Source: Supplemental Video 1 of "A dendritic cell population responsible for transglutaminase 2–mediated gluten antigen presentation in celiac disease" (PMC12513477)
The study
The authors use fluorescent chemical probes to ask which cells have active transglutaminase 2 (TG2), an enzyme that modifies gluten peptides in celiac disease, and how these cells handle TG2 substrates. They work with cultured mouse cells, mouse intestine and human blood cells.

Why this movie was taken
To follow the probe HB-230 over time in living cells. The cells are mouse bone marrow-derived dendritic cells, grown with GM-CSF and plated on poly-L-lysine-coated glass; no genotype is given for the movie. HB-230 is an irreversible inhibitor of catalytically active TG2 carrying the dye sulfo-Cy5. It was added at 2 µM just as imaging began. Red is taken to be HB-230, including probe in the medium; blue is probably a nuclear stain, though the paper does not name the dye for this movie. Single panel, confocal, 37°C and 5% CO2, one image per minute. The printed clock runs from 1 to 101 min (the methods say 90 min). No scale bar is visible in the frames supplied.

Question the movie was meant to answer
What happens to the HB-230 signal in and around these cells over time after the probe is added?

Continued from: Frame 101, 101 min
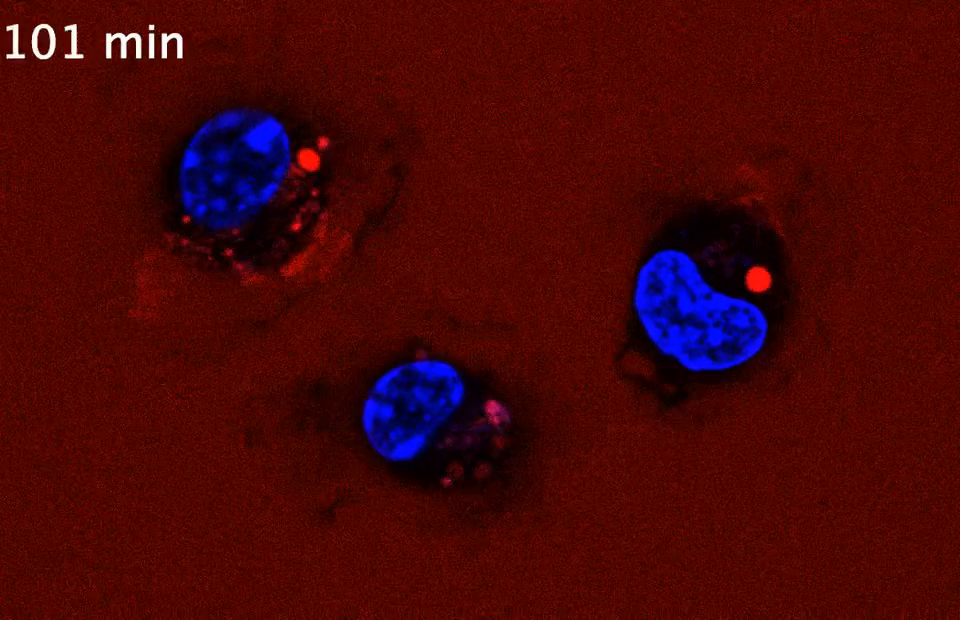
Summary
Dendritic cells sample their surroundings by enclosing medium and membrane in vesicles, then concentrating the cargo. At 1 min the cells excluded HB-230, and ruffles and veils remodelled within each minute. By 4-5 min one cell held spots nearly as bright as the medium, probably swallowed fluid; by about 19-21 min several outshone it. Round bodies beside its nucleus brightened between 25 and 34 min, and bright lines then spread beside the nucleus from about 34 to 52 min before puncta replaced them. From 60 to 73 min one large body in this cell halved in width and rose from the medium's level to over three times it. The kidney-shaped-nucleus cell stayed nearly empty until 70 min, after probe-bearing material had drifted up to it and a bright crescent on its margin had shrunk. The middle cell, despite vigorous ruffling, concentrated probe strongly only after 80 min, when a medium-bright body from 74 min shrank and brightened. By 101 min the first two cells each held one dominant bright body, probably a late endolysosome. Pericellular patches were present intermittently from 12 min. The diffuse cytosol stayed dark, suggesting that most detectable probe remained in vesicles or outside the cells.

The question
The movie answers the localisation question clearly for these three cells, and the mechanism only partly. HB-230 moves from exclusion (1 min), through medium-like spots (4 min), to concentrated vesicles in one cell (about 20 min), two (70 min) and all three (83-90 min), with patches outside cells from 12 min. The medium dims by almost 40% between 5 and 20 min and then changes little, so later brightening is not just falling background. Macropinocytosis is well supported for part of the uptake, because bodies that start at the medium's brightness shrink as they brighten, and the shrinkage is enough to explain the measurable rise. Engulfment of probe-bearing material probably adds to it. Receptor-mediated entry is not excluded; TG2-bound ligands have been proposed to enter dendritic cells through LRP1 (PMC13437925). The movie cannot show whether active TG2 captures the probe, because no inhibitor, TG2-deficient or inactive-probe control is included.

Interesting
1. Neighbouring cells concentrated probe at very different times (about 20, 70 and 80 min or later). This could reflect maturity, TG2 or receptor levels, vesicle handling, or, for the kidney-shaped-nucleus cell, chance contact with drifting material. The difference is clear, though three cells and one optical section limit it. Test with z-stacks of many cells, adding fluorescent dextran and MHC II/CD86 markers.

2. Some probe-rich material outside cells is mobile. Bright pieces drifted in at 43-52 min before a crescent formed on the kidney-shaped-nucleus cell, and a patch beside the first cell became a compact body in it at 74-77 min. Dying cells or shed membrane may bind HB-230 and be eaten; in wounded fibroblast layers, active TG2 may be liberated partly from lysed cells (PMC2267210). I am confident of the movement, moderately of the engulfment, and unsure what binds the probe. Test with a membrane label, a dead-cell dye, TG2 staining, and TG2-deficient cells or prior TG2 blockade.

3. Probe reached compartments giving signal in the nuclear-stain channel. One in the first cell had this signal from the first minute and filled with HB-230 to about the medium's level by 46 min; the middle cell's shrinking macropinosome gained it after 80 min. Both fit delivery to lysosomes that trapped dye, though autofluorescence is possible. Test with unstained and single-label controls plus LAMP1 staining.

